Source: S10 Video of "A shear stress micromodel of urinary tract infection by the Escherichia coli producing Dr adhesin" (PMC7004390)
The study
The authors pass suspensions of E. coli through a parallel plate flow chamber over human bladder T24 cells or type IV collagen, and test how shear stress and the shape of the cell surface affect bacterial adherence.

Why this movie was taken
It gives sample recordings of an overgrown T24 layer with budding cells (rounded cells protruding from the layer) at a shear stress of 0.42 pN µm-2. Two runs are shown one after the other. The first 6 s of video use E. coli AAEC191/Dr-stop/GFP, which lacks Dr fimbriae (negative control); four budding cells are circled and labelled; scale bar 50 µm. The rest uses E. coli AAEC191/Dr/GFP, which carries Dr fimbriae; scale bar 20 µm. Bacteria express GFP (green); no label is described for the T24 cells. Exposure was set so that floating bacteria blur out and surface-bound ones appear as bright spots. Playback is 3-fold accelerated; no clock is printed. Flow direction is not stated for this movie.

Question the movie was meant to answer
Do bacteria of each strain settle on a cell layer with budding cells under flow, and if so where and when?

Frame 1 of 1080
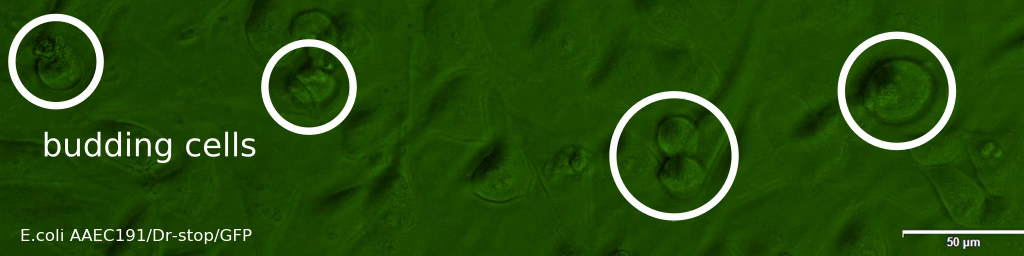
The bladder-derived T24 cells form a crowded layer, and some have lost their flat shape and bulge into the channel. Flattened, elongated cells make up most of the surface, while the four circled sites hold rounded cells roughly 15-30 µm across. One site holds two round cells pressed together, possibly daughters of a recent division. The two sites at the other end of the layer look lumpy and granular, so some of these cells may instead be blebbing or dying; shape alone cannot settle this.

E. coli carried over this layer must touch a cell and form bonds quickly enough to resist drag. From other work, Dr fimbriae supply such bonds by binding CD55 (decay-accelerating factor) on host cells and type IV collagen. The Dr-stop strain lacks these fimbriae, so this run tests whether flow and surface shape alone can retain bacteria. A protruding cell should divert flow, probably raising shear over its crown and leaving slower fluid beside or behind it, where bacteria might linger.

At the start, no bright GFP spot marks a bound bacterium on either the rounded or the flat cells; the unlabelled host cells show through relief-like contrast. The surface therefore appears uncolonised, though blurred floating bacteria could already be passing.

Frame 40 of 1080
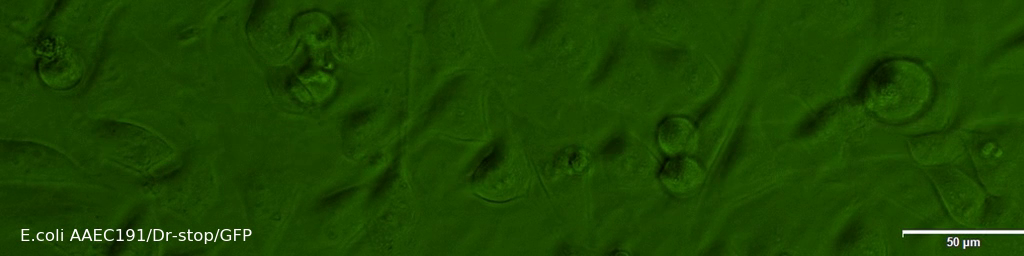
Dr-stop E. coli touch the T24 layer but do not colonise it. Late in this interval one arrives as a streak over a raised, flatter cell, sits there as a bright, compact GFP spot for roughly a second while creeping a few micrometres, and is gone by the current frame. Contact without Dr fimbriae can therefore nearly stop a bacterium, through slow fluid beside a ridge or weak bonds, but here it does not hold one. Another seems to skirt the rim of the large rounded cell for about 1.3 s before leaving on its far side, and one brushes a lumpy site. All are displaced toward the end with the large rounded cell, so flow probably runs that way. No spot persists on the rounded cells, around their bases or on the flat cells, although the interval is too short to exclude rare attachment.

The T24 cells keep their shape and position, so even the protruding ones are anchored well enough to withstand this flow. With the circles removed, one of the sites I called lumpy is seen to adjoin a second rounded cell just outside its former circle. It may therefore be another pair from a division, although its granular surface still leaves blebbing or death possible.

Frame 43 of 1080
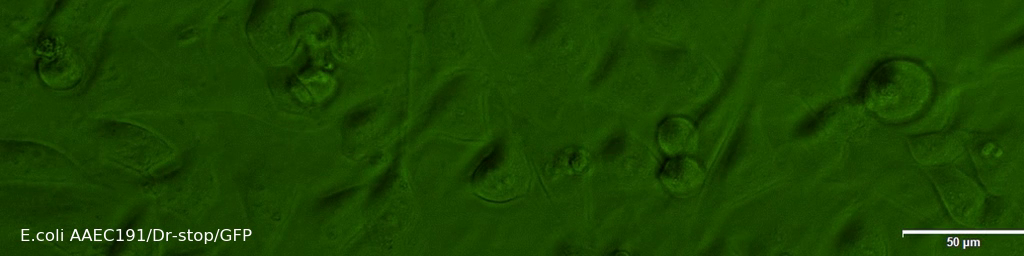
Dr-stop bacteria are probably passing over the T24 layer without being held. Elongated smears seen near the large rounded cell in the previous frame are gone now, and new ones lie along both its flanks, one of them over the raised margin of its flattened neighbour. GFP-bearing bacteria carried along during each exposure would leave smears like these, whereas a bound bacterium would stay as a compact spot. The smears run roughly along the layer's long axis, consistent with the flow direction inferred before.

The new smears bend round the rounded cell. The protruding cell is probably steering fluid and bacteria around itself, although on one side the neighbour's edge could add to the impression. No bacterium stays against the flank, so closeness to a bulge has not led to capture here. The interval is too brief to judge rare attachment, and the host cells themselves do not change.

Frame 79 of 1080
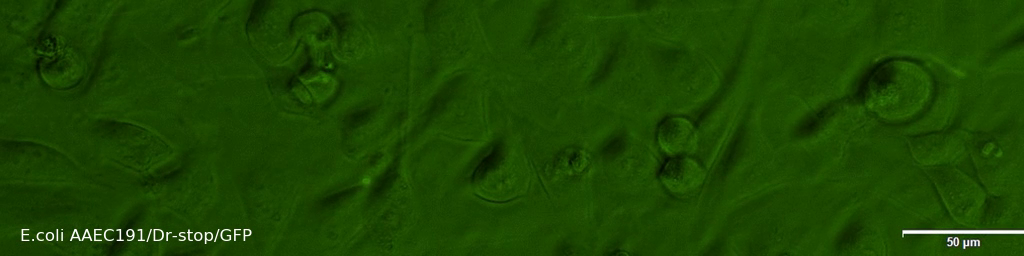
A Dr-stop bacterium has slowed almost to rest on the T24 layer, and stays longer than the one that paused earlier. It moves about 20 µm in 0.9 s along a ridged, flattened cell, away from the rounded ones, then creeps less than 4 µm in the next 2.7 s and under 0.5 µm in the last 0.9 s. It moves toward the end with the large rounded cell, which fits the flow direction inferred before.

Slower fluid in the relief between raised cells could explain the slowing without Dr fimbriae, as could weak contact. The earlier pause ended within about a second, so this one's shrinking steps do not show that it is anchored, and its fate is still open.

A fresh smear curves around the large rounded cell on the flank away from the neighbour's raised edge. This strengthens the idea that the bulge steers bacteria around itself. None stays there, and the host cells keep their shape.

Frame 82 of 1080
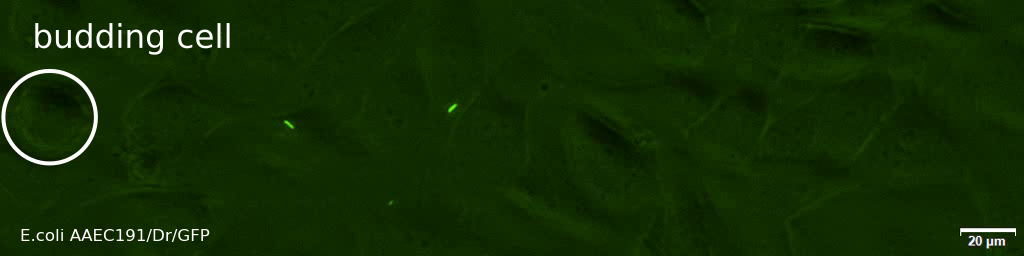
Dr-fimbriated E. coli are probably already held on the T24 layer as this second run opens on a different field. Two bacteria show as sharp GFP rods about 4 µm long, where the Dr-stop strain gave mostly faint smears. The rods lie at nearly right angles to each other, so drag has not simply aligned them with the flow. This fits bacteria tethered by Dr fimbriae, probably through CD55 on the cell surface, but only continued residence will prove it. A third, fainter spot could be a bacterium slightly out of focus or only briefly in contact.

Both rods sit over the flattened cells, roughly 70 and 130 µm from the edge of the circled budding cell, which carries no clear bacterium. Attachment therefore does not seem to require direct contact with a bulge. Their arrival was not recorded, so when they settled is unknown, and the cut leaves the creeping Dr-stop bacterium's fate unresolved.

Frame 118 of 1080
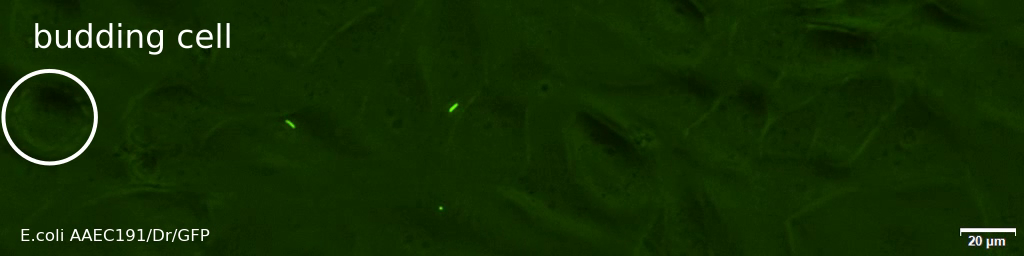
Two Dr-fimbriated bacteria are now convincingly anchored to the flattened T24 cells. Both GFP rods keep their place and orientation, so their bonds, probably Dr fimbriae on CD55, resist drag and stop them from swinging into line with the flow.

The third bacterium, faint in the earlier note, is travelling. It covers about 18 µm in uneven steps, away from the budding cell, at an average of about 2 µm per second that is the same in both halves of the interval. This is far below what fluid even a micron above a flat surface should reach at this shear stress. It is therefore probably touching the cells, with bonds forming and breaking. It stays compact, as if seen nearly end-on, while its brightness rises and falls, which suggests that it tumbles or tips as it goes. It shows no sign of arrest. Because a Dr-stop bacterium also crept, slow travel alone does not prove fimbrial binding.

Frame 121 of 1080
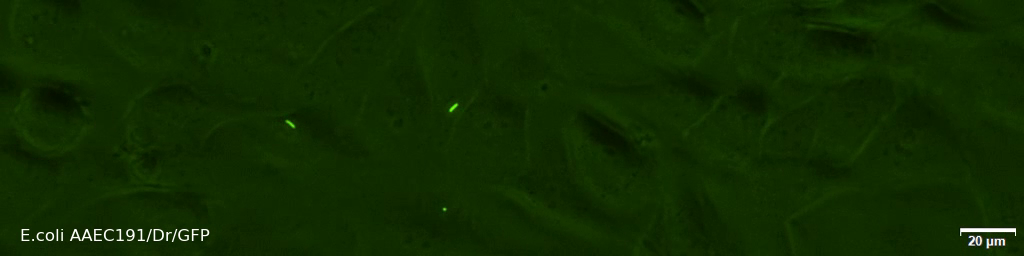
The third Dr-fimbriated bacterium keeps creeping over the flattened T24 cells. It advances about 1 µm away from the budding cell in 0.7 s while the two anchored rods stay put, so this is real travel and not drift of the field. That is close to its earlier pace and within its step-to-step variation, so it is not coming to rest. It also dims briefly before brightening again, as if it tipped about a contact or moved slightly out of focus. Such stepping would fit a bond breaking and the bacterium catching again, probably through Dr fimbriae on CD55, but loose rolling contact would look similar.

With its circle gone, the budding cell shows as a rounded body roughly 25 µm across with no clear bacterium on its visible surface or around its base. So far, then, retention in this field is confined to the flatter cells, although three bacteria are too few to show a preference.

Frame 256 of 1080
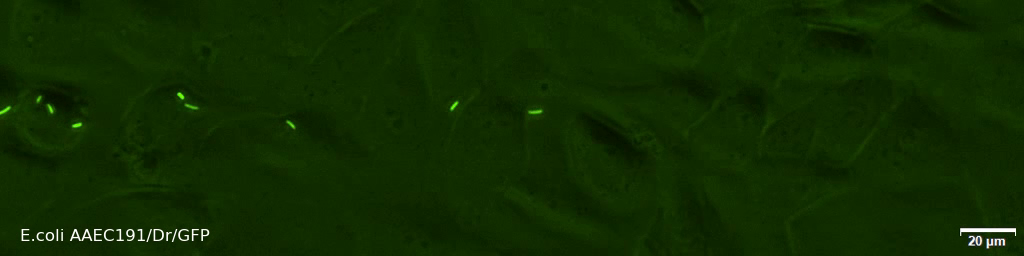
Dr-fimbriated bacteria now colonise the budding cell, overturning the earlier impression that retention was confined to flatter cells. Within about 2 s a bacterium is held on its flank, where it keeps its place and angle. Later another lies against its opposite edge, and two more are caught on its upper surface. One collects on the neighbouring raised cell, and a second touches down there at the very end. The only new rod on flatter surface has held for about 3 s.

The bulge probably intercepts bacteria by projecting into the stream, with Dr fimbriae then binding CD55. If flow runs the way the earlier traveller went, the first catch is on the sheltered downstream side. The upper bacteria reorient, and one swings about 50° with less than 1 µm of displacement, suggesting few bonds that act as a pivot.

The traveller goes on for about 10 µm, with one step of some 2.5 µm back upstream, and then disappears, probably released. The two original rods hold, so firm and transient contacts coexist.

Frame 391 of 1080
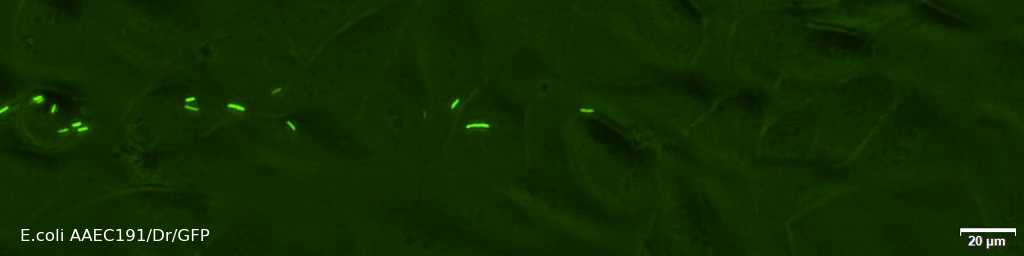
Dr-fimbriated bacteria are now accumulating faster than they leave: none is clearly lost over roughly 30 s of real time, while several settle. The rod untested earlier apparently slips about 18 µm farther from the budding cell, then stops beside the rim of a large raised cell and creeps less than 1 µm over some 25 s. That slip strengthens the inferred flow direction, and the sequence fits weak first contacts giving way to enough bonds, probably Dr fimbriae on CD55, to resist drag.

The budding cell gains two bacteria beside the one first caught on its probable downstream flank, and probably another on its upper surface. Slower sheltered fluid may lengthen contact there, though these arrivals are few. On the neighbouring raised cell, one bacterium shifts about 4 µm and swings nearly parallel to its companion without detaching, suggesting rebinding.

Others settle just beyond that neighbour, so capture is not limited to rounded cells. The last arrival, an 8 µm rod on a flatter cell, may be about to divide; its hold is untested.

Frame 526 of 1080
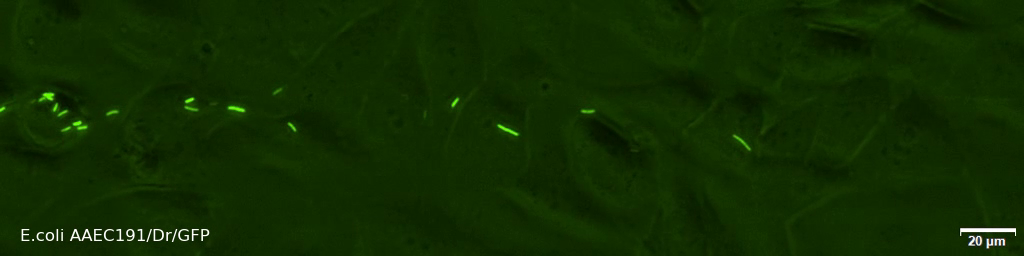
The long Dr-fimbriated rod on the flatter cell stays held, but only loosely. It creeps about 4 µm away from the budding cell over some 20 s. Then its downstream end stays put while the rest sweeps round through roughly 150°, from pointing upstream to trailing downstream. The upstream bonds probably failed, leaving a patch near one end, perhaps Dr fimbriae on CD55, as a hinge. This is the best evidence yet that flow runs away from the budding cell. The rod also bends slightly, so it may be a pair of undivided cells or a filament.

Capture continues without any clear loss. The budding cell gains two bacteria at almost the same moment on its already occupied upper surface; one of them slides past a resident and comes to lie just downstream of it. Another settles just beyond the cell's downstream side and holds for about 19 s, consistent with a sheltered wake, though one arrival cannot establish that. Far downstream, a second long rod, nearly 10 µm, reaches the flatter cells late, then creeps about 5 µm in shrinking steps over 9 s while turning some 30°.

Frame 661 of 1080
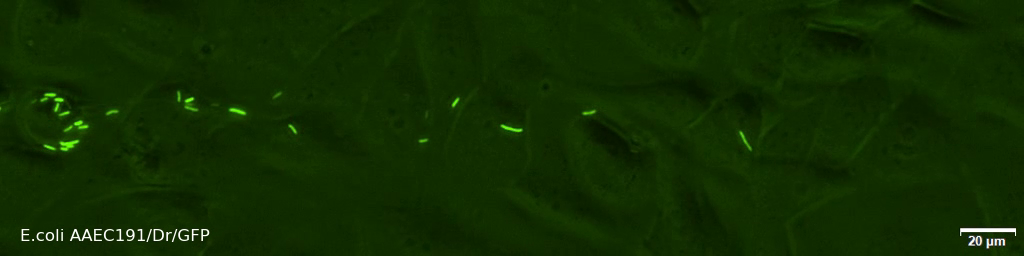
Dr-fimbriated bacteria bunch together beside the budding cell, and flow then combs them out along its rim. A single rod slides in from upstream along the layer; a brighter clump overtakes it, and the merged group creeps some 13 µm in about 4 s before sticking to a bare stretch of flank. The cluster is therefore assembled at least partly on the surface, a slow traveller being joined by others. Over the next 25 s it separates into roughly four rods: the rearmost shifts only about 4 µm, while the others slide some 10 µm toward the downstream side. Drag seems to break links between bacteria, and perhaps the first bonds to CD55, yet none is clearly swept off. Downstream accumulation can therefore come from sliding as well as capture in sheltered fluid.

The two piled rods on the upper surface also separate. A newcomer on the neighbouring raised cell turns nearly across the flow and holds, and another has held for about 5 s on flatter cells. The second long rod pivots early and then stays, so its hold now looks firmer.

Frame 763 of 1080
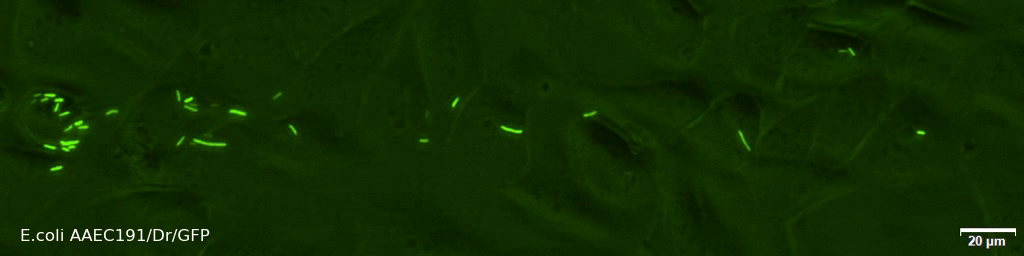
A clump of Dr-fimbriated bacteria touches the budding cell but is not kept. It runs onto the occupied downstream flank, slides along it for about 5 s, pulls free and lodges some 20 µm beyond, at the edge of the neighbouring raised cell. About 2 s later it is gone, leaving one rod, probably a member that broke free. This is the first likely clear loss since accumulation began, and it supports both clumped travel and the inferred flow direction. A clump catches more drag, so a few bonds to CD55 may fail together.

The remaining rod advances about 14 µm in two bursts, creeping between them and nearly stopping at the end, as if it repeatedly lost and regained its hold. Another rod passes beside the budding cell and slows steadily on the adjoining flatter surface, from several micrometres per second to almost none, which fits bonds accumulating. Far downstream, one or two bacteria linger on a ridged cell but shift and turn, while another has held for about 4 s. A filament about 12 µm long brushes the budding cell's flank and within a second stops on the neighbouring raised cell; it has stayed there about 2 s. Most established bacteria stay put.

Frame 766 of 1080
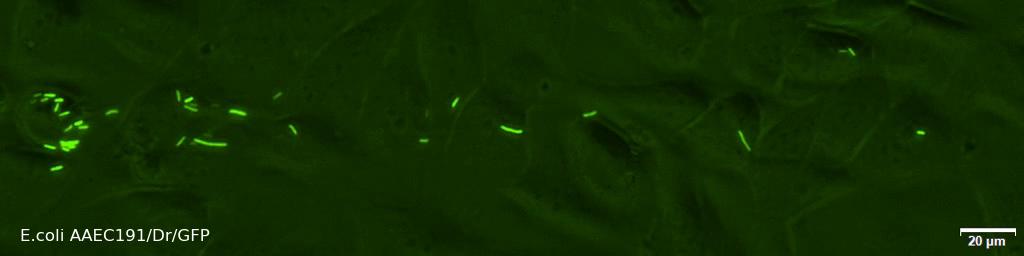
Another Dr-fimbriated bacterium, or a small clump, has just touched down among those already held on the budding cell's downstream flank. Bright GFP fills the narrow gap between overlapping rods there in a single step of roughly 0.2 s of real time, and is still in place about 0.4 s later. The surrounding rods keep their positions, so this is probably a new arrival and not a rearrangement of the group.

The newcomer may be binding CD55 in the gap, catching on its neighbours, or both. Held bacteria could also slow the fluid between them and give a newcomer longer to form bonds. However, a clump that reached this flank earlier left after about 5 s, and contact lasting under half a second is not yet capture.

Elsewhere nothing is clearly gained or lost. The filament on the neighbouring raised cell stays put, but under a second is too short to call it anchored.

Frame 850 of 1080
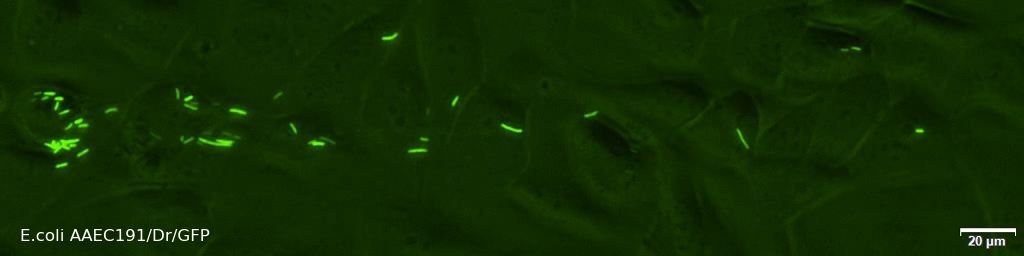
Dr-fimbriated bacteria that let go of the budding cell are being caught again downstream. The newcomer in the flank gap is released at once, smears over the neighbouring raised cell and stops against the filament. An 8 µm rod then edges past the filament's downstream end, slides about 4 µm in 2 s and leaves; within 0.4 s a rod of the same length appears some 53 µm farther along and holds for about 10 s, so it is very probably the same one. The filament keeps its place for roughly 19 s, so it now counts as anchored. Others come to lie along it, two of them faint, probably because they sit at a different height on the raised surface.

The budding cell's flank takes on a group and soon sheds at least part of it, as fainter bacteria pass on to linger just upstream of the filament; it is crowded again by the end, and one rod has settled just beyond it. A small group reaches the flatter cells beyond the filament in the last 3–6 s, and a rod has just landed well to one side; both holds are untested. Most older residents stay, so bonding, probably to CD55, outlasts drag.

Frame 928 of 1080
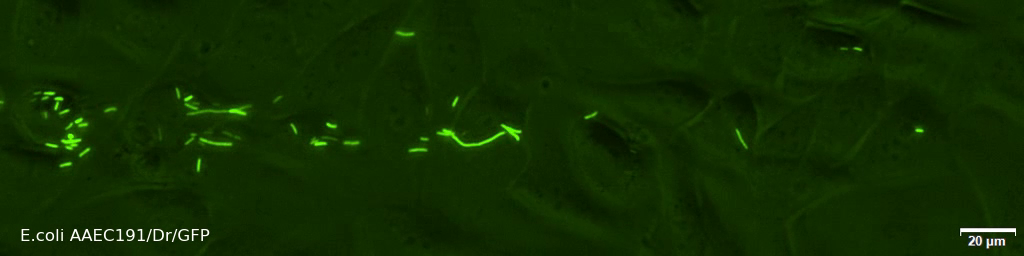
Filamentous Dr-fimbriated E. coli now span gaps between bacteria already held on the T24 cells. A thin filament roughly 20 µm long catches between rods on the neighbouring raised cell and remains for about 3 s. Farther downstream, another streaks across the layer and in less than a second lies between a recently held pair and the first long rod, the one that swung about its end earlier. Both plainly arrived and did not grow there; failed division elsewhere probably made them. The second filament curves, as if snagged at both ends, though its hold is untested.

The pair, shed from the small group beyond the raised cell, slid about 10 µm before holding for some 6 s. A rod also landed against the first long rod's end, then swung. Residents may therefore act as obstacles or extra anchors, although CD55 beneath could suffice.

The rod off to one side pivots through about 150° around one end within 9 s, then trails downstream and holds, supporting hinge-like attachment and the inferred flow direction. The small group beyond the first filament keeps members of its own, while the budding cell's flank clump loosens and sheds one or two.

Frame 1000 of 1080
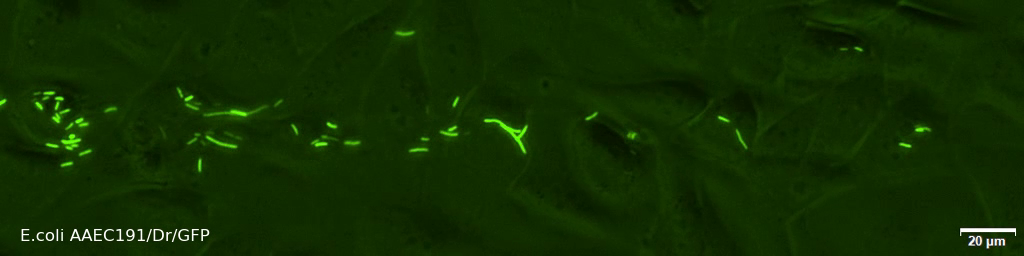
The longest filamentous Dr-fimbriated bacterium loses its upstream hold but not its downstream one. Over roughly 16 s of real time its upstream end parts from the settled pair and moves about 12 µm downstream, while its far end slides some 9 µm past the first long rod. The filament flexes from an arc to a shallow S and turns obliquely until it lies across that rod. The suggested snag at both ends was therefore at best brief upstream.

The pair and the first long rod stay in place, but a shorter rod beside the latter swings to and fro as the filament shifts, suggesting contact between them. Long bacteria catch much drag; downstream entanglement, bonds to CD55, or both could retain this one.

The thin filament on the neighbouring raised cell also slips about 6 µm without leaving. A rod settles beside the second long rod, far downstream, and another joins the bacterium farthest downstream; both hold about 5 s. The budding cell gains three bacteria on top, each turning after it lands. A blurred group has just appeared beyond a raised cell, its hold untested.

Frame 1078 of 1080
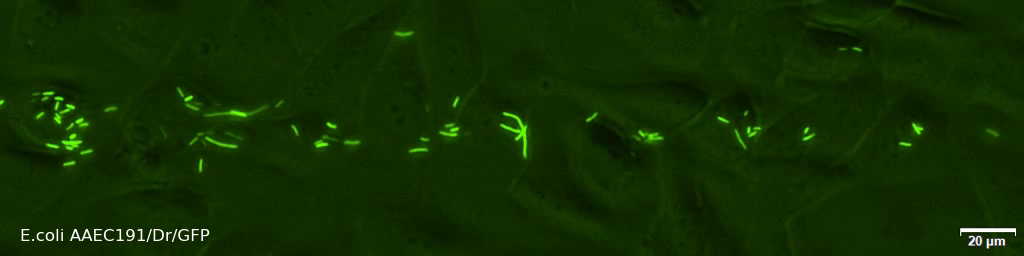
Dr-fimbriated bacteria keep spreading downstream as clumps land, slide, separate and are caught again. The previously blurred group beyond the raised cell resolves into several rods about 6 µm farther on within 3 s, then mostly holds for some 15 s while one member slips off its downstream end. Farther along, a clump strikes the upstream end of the anchored second long rod. Within 3 s it opens into at least three rods a few micrometres downstream, while the long rod stays put. One rod then peels off this cluster and stops within 1 s some 17 µm beyond, and a second follows it moments later. Drag breaks contacts between bacteria, and Dr fimbriae probably rebind them, likely to CD55.

The longest filament's upstream part shifts about 7 µm and swings away from the first long rod beneath it, which has not moved, so the two now form a fan; the filament's downstream end stays nearly fixed.

The budding cell gains more bacteria on top and stays heavily occupied, but flatter and raised cells also hold bacteria. The Dr-stop run showed no lasting capture, although that recording was much shorter and covered a different field.

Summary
Dr-fimbriated E. coli colonise T24 cells under flow by catching, sliding or pivoting, and then holding, while drag breaks some contacts and the released bacteria are often caught again downstream. Dr fimbriae probably supply the bonds by binding CD55, which the movie does not show directly. Times are real, estimated from 3-fold playback.

Over about 18 s, Dr-stop bacteria passed as faint smears that bent round the rounded cells; one paused on a raised cell for about a second and left, and another had slowed almost to rest when the run ended. The Dr run (about 220 s, another field) opened with two rods already on flatter cells, and both stayed to the end. The budding cell caught its first bacterium on its flank after about 11 s and others on top by about 30 s. By about 70 s it held roughly half of some 15 bound bacteria. Clumps appeared from about 100 s; one was combed apart on the flank, and another slid off and was lost by about 145 s. By about 220 s several dozen bacteria occupied the budding cell and a trail downstream, the cell itself carrying roughly a quarter of the bound GFP signal, while the host cells kept their shape.

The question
The movie answers this partly. Dr-fimbriated E. coli clearly settle: two rods are bound at frame 82, and the budding cell is colonised by frame 256 and crowded by frames 391, 766 and 1078. Flatter and raised cells downstream also hold bacteria, increasingly after frame 850. Dr-stop bacteria show no lasting capture in frames 1–79, although one was almost stationary at frame 79.

In this movie alone the strain comparison is weak: the Dr-stop run is about twelve times shorter, shows a different field, and bacterial concentration is not given. The paper's longer S9 Video supports it. Over an overgrown layer at the same shear stress, persistent Dr-stop spots fell from eight to three or fewer, while Dr spots rose from about 190 to 540. In S2 Video, anti-DAF (anti-CD55) antibody left most Dr bacteria moving past T24 cells, which supports CD55 as the receptor. The first Dr arrivals here were not recorded. With one budding cell and no layer lacking bulges, this movie suggests that budding cells favour capture but cannot prove it.

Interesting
1. More than 90% of the bound signal lies in a band roughly 30 µm wide, about the budding cell's width, running some 300 µm downstream (frame 1078). Part of it comes from relay: bacteria leave the flank and stop farther on (frames 766–850), and rods peel off a cluster and catch again (frames 1039–1060). S9 Video also shows bands along one axis. A wake, or uneven supply of bacteria, may add to it; two rods lay in this band at the start. Flow alone need not favour the lee side, since in experiments with pillars motile bacteria attached there but non-motile ones did not follow that pattern (PMC7275075), and motility of these strains is not given. Tracking every bacterium, mapping flow with beads and reversing flow would help.

2. Bacteria slip in shrinking steps or swing around one end before holding (frames 526, 763, 928). Bonds may accumulate with contact time and cluster near a pole. I am fairly confident of the motion, but not of the bonds: some bacteria speed up again after slowing, and a Dr-stop bacterium also slowed in shrinking steps. CD55 blockade and fimbrial labelling during high-speed imaging would test this.

3. Clumps and filaments stop beside residents (frames 766–1078), so held bacteria may promote further capture. My confidence is low: the newcomer at frame 766 left within a second, and shared sheltered fluid would cluster bacteria too. Two-colour bacteria, membrane staining and seeding a bare area with residents could separate these explanations.

